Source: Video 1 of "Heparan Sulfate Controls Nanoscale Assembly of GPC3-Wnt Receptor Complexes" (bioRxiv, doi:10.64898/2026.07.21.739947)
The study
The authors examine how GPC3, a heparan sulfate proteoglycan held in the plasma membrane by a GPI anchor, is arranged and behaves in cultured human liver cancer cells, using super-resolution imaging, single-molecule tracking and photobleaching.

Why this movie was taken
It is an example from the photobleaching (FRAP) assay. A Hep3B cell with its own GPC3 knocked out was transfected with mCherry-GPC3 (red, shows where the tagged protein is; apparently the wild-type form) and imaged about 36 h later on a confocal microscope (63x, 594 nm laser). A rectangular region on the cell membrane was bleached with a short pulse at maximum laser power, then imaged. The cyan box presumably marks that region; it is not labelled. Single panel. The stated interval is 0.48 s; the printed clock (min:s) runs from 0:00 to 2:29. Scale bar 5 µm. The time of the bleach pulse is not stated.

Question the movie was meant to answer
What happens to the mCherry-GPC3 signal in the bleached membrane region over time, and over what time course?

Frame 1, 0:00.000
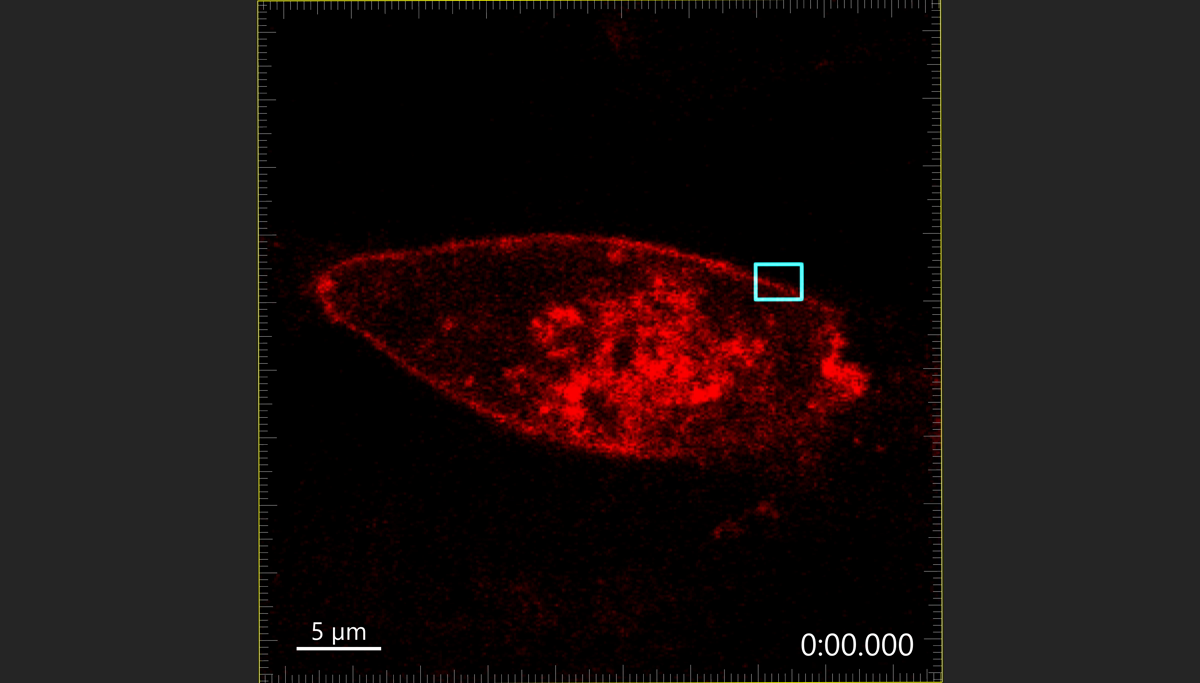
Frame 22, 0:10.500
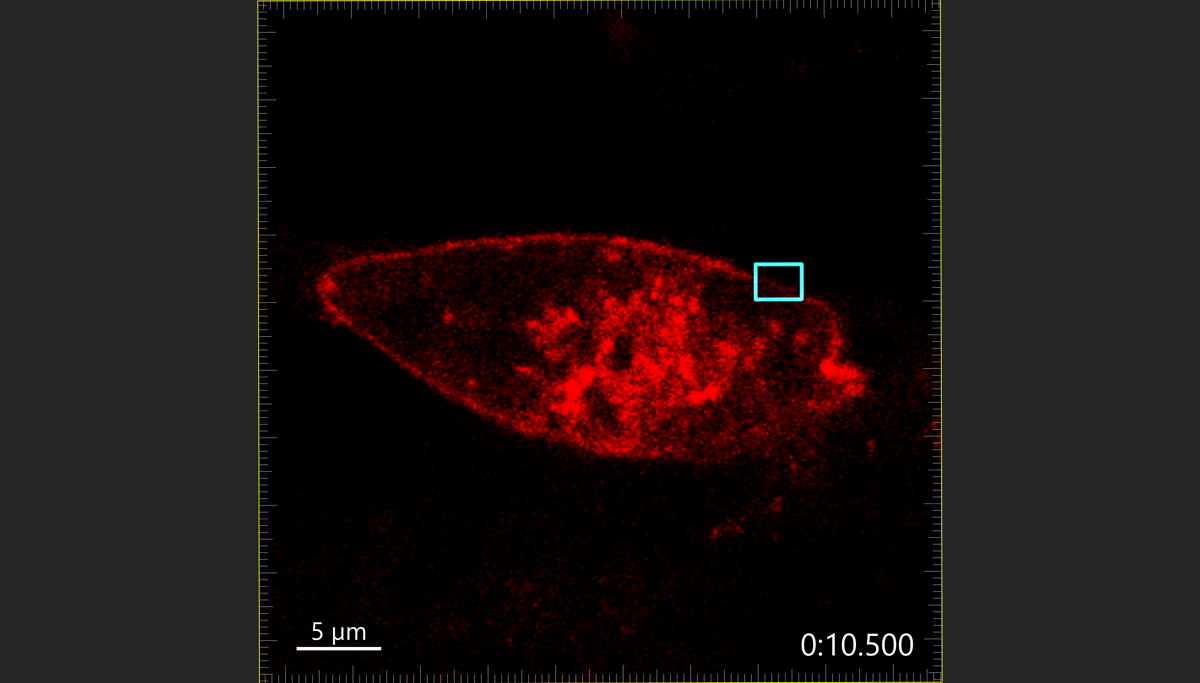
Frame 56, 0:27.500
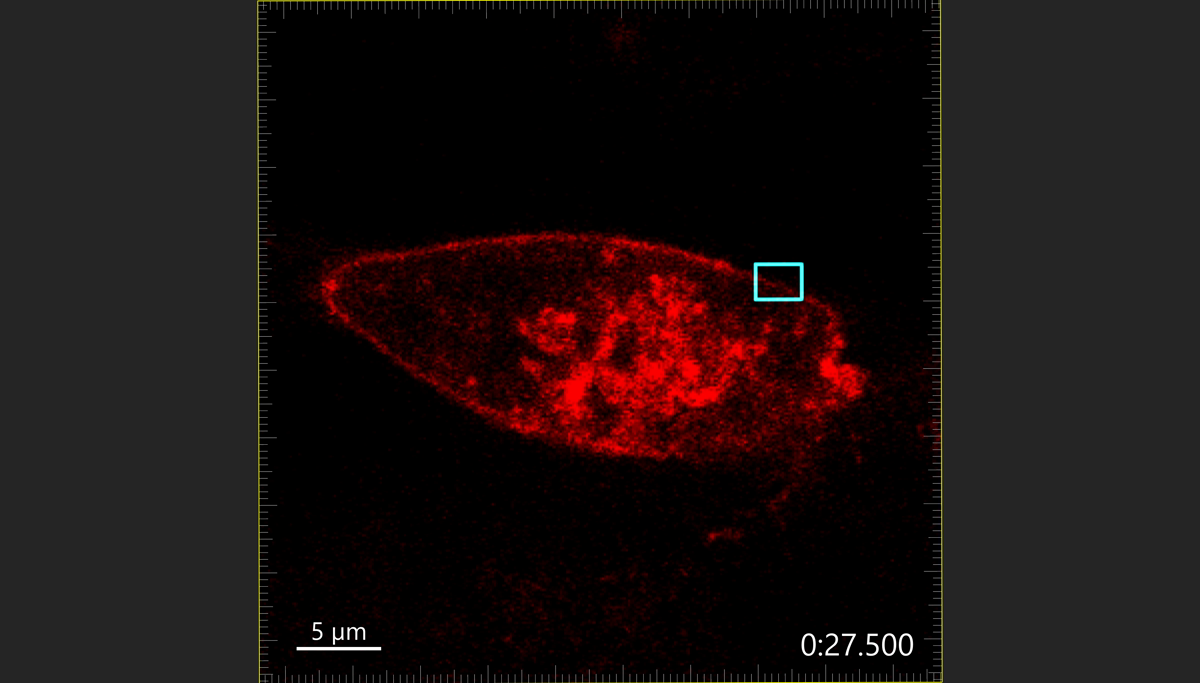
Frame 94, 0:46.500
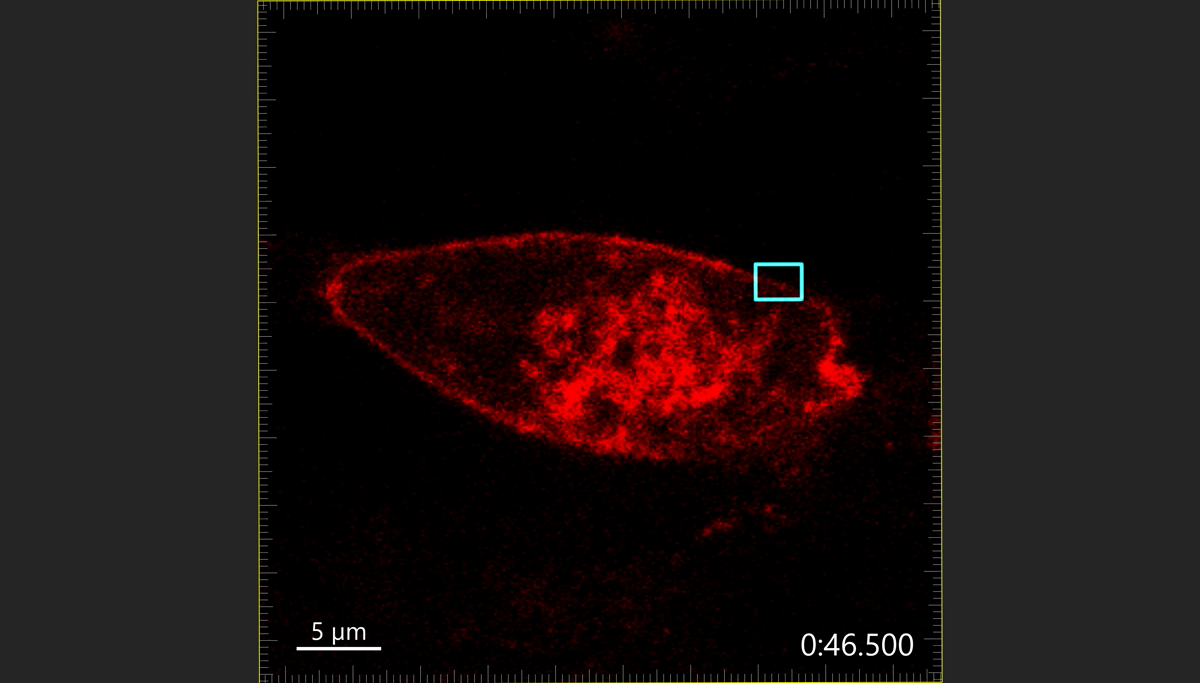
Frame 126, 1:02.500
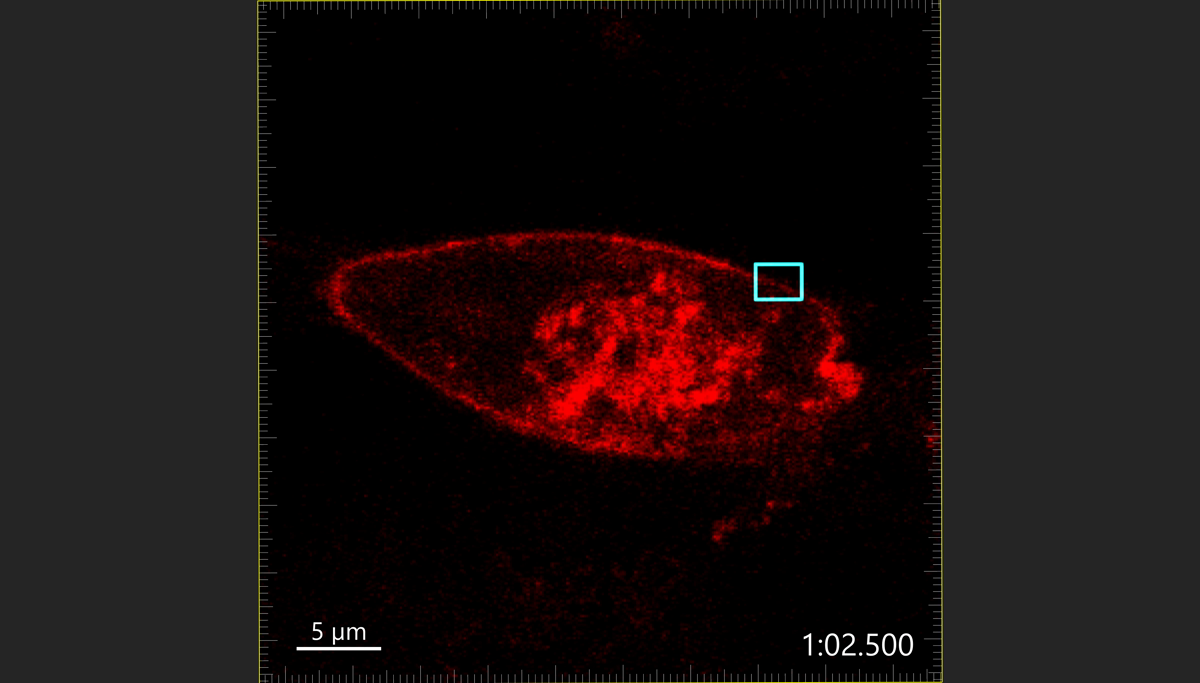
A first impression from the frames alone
A GPC3-positive extracellular strand shortens and folds from a line to a hook to a ring-like cluster. Seen: in the first half minute a dotted trail runs from the cell's lower end to a strand. The strand becomes curved at about 1:20-1:26, beaded at about 1:33-1:41, curved again near 2:00, and compact and ring-like from about 2:11. Its link to the cell is faint throughout. Inference: it may be a retraction fibre losing tension and coiling after it detaches, or one forming a vesicle such as a migrasome. Established: such fibres and vesicles can carry membrane proteins, and GPI-anchored proteins can leave cells on shed membrane. This would be a route for GPC3 to leave the cell as membrane-bound material and not as a cleaved ectodomain.

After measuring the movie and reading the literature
A thread beside a liver cancer cell folds
In one movie of one liver cancer cell, a thin thread carrying the surface protein glypican-3 bends and folds into a clump within two and a half minutes, most likely an ordinary flexible membrane fibre, with no proof that it breaks off or forms a vesicle.

Glypican-3 coats this liver cancer cell, so thin membrane extensions should also glow. The tests that would settle this finding (z-stack, membrane and actin markers, unbleached control) cannot be run on this single-plane, single-colour movie. All that follows rests on 1 strand in 1 cell.

Seen: a beaded strand about 5 µm long in the plane, below the cell's right end, folds into a clump. Its radius of gyration falls from 1.71 µm in the first half minute to 0.90 µm in the last. Odd and even frames agree (r = 0.995) and threshold does not matter. Drift and bleaching are too small to explain it.

Two parts of the first description fail. The fibre is not shown to shorten: its area does not fall and signal rises 17-20%, even with the link region included, so some signal enters from outside the area or plane. And the ring is brief: its hole exists only about frames 277-288 and then opens. The path is also not one-way; the inner part flips back and swings to the cell before compacting near 235-265.

Some measurements go against my reading of a simply swaying fibre. Compact shapes occur in 0 of 40 windows before frame 241 and 9 of 9 after, and the strand does not lose sharpness late. The change therefore lasts to the end of the movie. Detachment remains undecided: the ridge to the cell weakens at frames 61-120, returns at 141-240, and is no clearer than haze from 241, while link-region signal does not drop.

Related fibres occur in this study: at the cell's other pole, in Fig. 1A and in Fig. 5D. In Video 3, 2 of 2 followed fibres bend and straighten, at 15 min intervals. The FRAP figures, 4 and S2, show none of this, and I found no discussion in the text.

The nearest paper I opened, PMC8960877, reports filopodia that sweep, coil and shorten over minutes. What is left as new is one example carrying GPC3. Vesicle-borne GPC3 is already known (PMC10342088).

My best reading, about 75%, is an attached flexible fibre folding in three dimensions; true release is about 15%, migrasome formation about 3%. Cause, membrane identity, cell of origin and depth movement are untested. This is a small case of known fibre behaviour, not evidence for a release route. Video 3, where fibres and a bulb remain after the cell edge retracts and a punctate trail follows, is the better place to ask whether GPC3 is left behind.

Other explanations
1. Fibre that really detaches and recoils: about 15%. For: lasting compaction (9 of 9 late windows) with the link at haze level. Against: the link had weakened before and returned; link-region signal did not drop (26.7 early, 30.8 at frames 181-240, 29.6 late), although haze dominates that region; the clump does not drift away. Needed test: z-stack; cannot be run.
2. Migrasome or other vesicle forming: about 3%. For: beads and a brief ring. Against: no single spot swells into a stable round body and the ring opens. Needed test: vesicle marker; cannot be run.
3. Debris or matrix-bound GPC3 moved by flow: about 5%. Against: the outer end stays while the inner part swings.
4. Imaging artefact: about 2%.
These and the best explanation add to 100%.
Separate questions: the fibre may belong to a neighbour (about 15%, mostly inside the 75%; dim neighbour signal in a check, but the ridge runs to the imaged cell). Laser or bleach-pulse damage as the cause cannot be excluded: the box is on the opposite side, but there is no unbleached control.

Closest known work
Nearest opened: PMC8960877 (passages read). Filopodia sweep, bend, buckle, coil and shorten over minutes. Same: shape changes and time scale. Differs: actin label, z-stacks, optical-trap tethers, no GPC3. What is left as new: one example of such folding in a GPC3-labelled strand on a liver cancer cell.
PMC8410076 (passages read): glypicans act with Ihog on cytonemes in Drosophila. Differs: no folding strand.
PMC11257967 (passages read): review of vesicles from filopodia and retraction fibres; nothing on glypicans with the words searched.
PMC9950420, PMC10518826 (abstracts in search only): migrasomes on retraction fibres, and in liver cancer. No swelling is shown here.
PMC10342088 (passages read): GPC3 domains in small vesicles from hepatocytes and patient serum, so vesicle-borne GPC3 is known. Differs: no fibre.
PMC8387153 (passages read): GPC4 leaves astrocytes by shedding and anchor cleavage, not in vesicles.

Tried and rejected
First segmentation included the cell's lower skirt and hid the compaction; only its scale, drift, saturation and bleaching values are used. Repeated with a zone excluding the skirt.
Bottleneck connectivity found a link above dark background throughout (6-21 against 0.5-2), but its null sites lay outside the haze, so ridge against off-ridge values replaced it and leave the late link undecided.
Contour length from skeletons was too fragmented.
Focus and signal-balance test: zone sharpness did not fall and link-region signal did not drop, so neither loss of focus nor a break is shown.
Recurrence test: compact shapes never occurred before frame 241, so plain reversible swaying is not demonstrated.
GPC3 enrichment was not measured, as there is no membrane reference. Migrasome reading rejected because the ring opens.

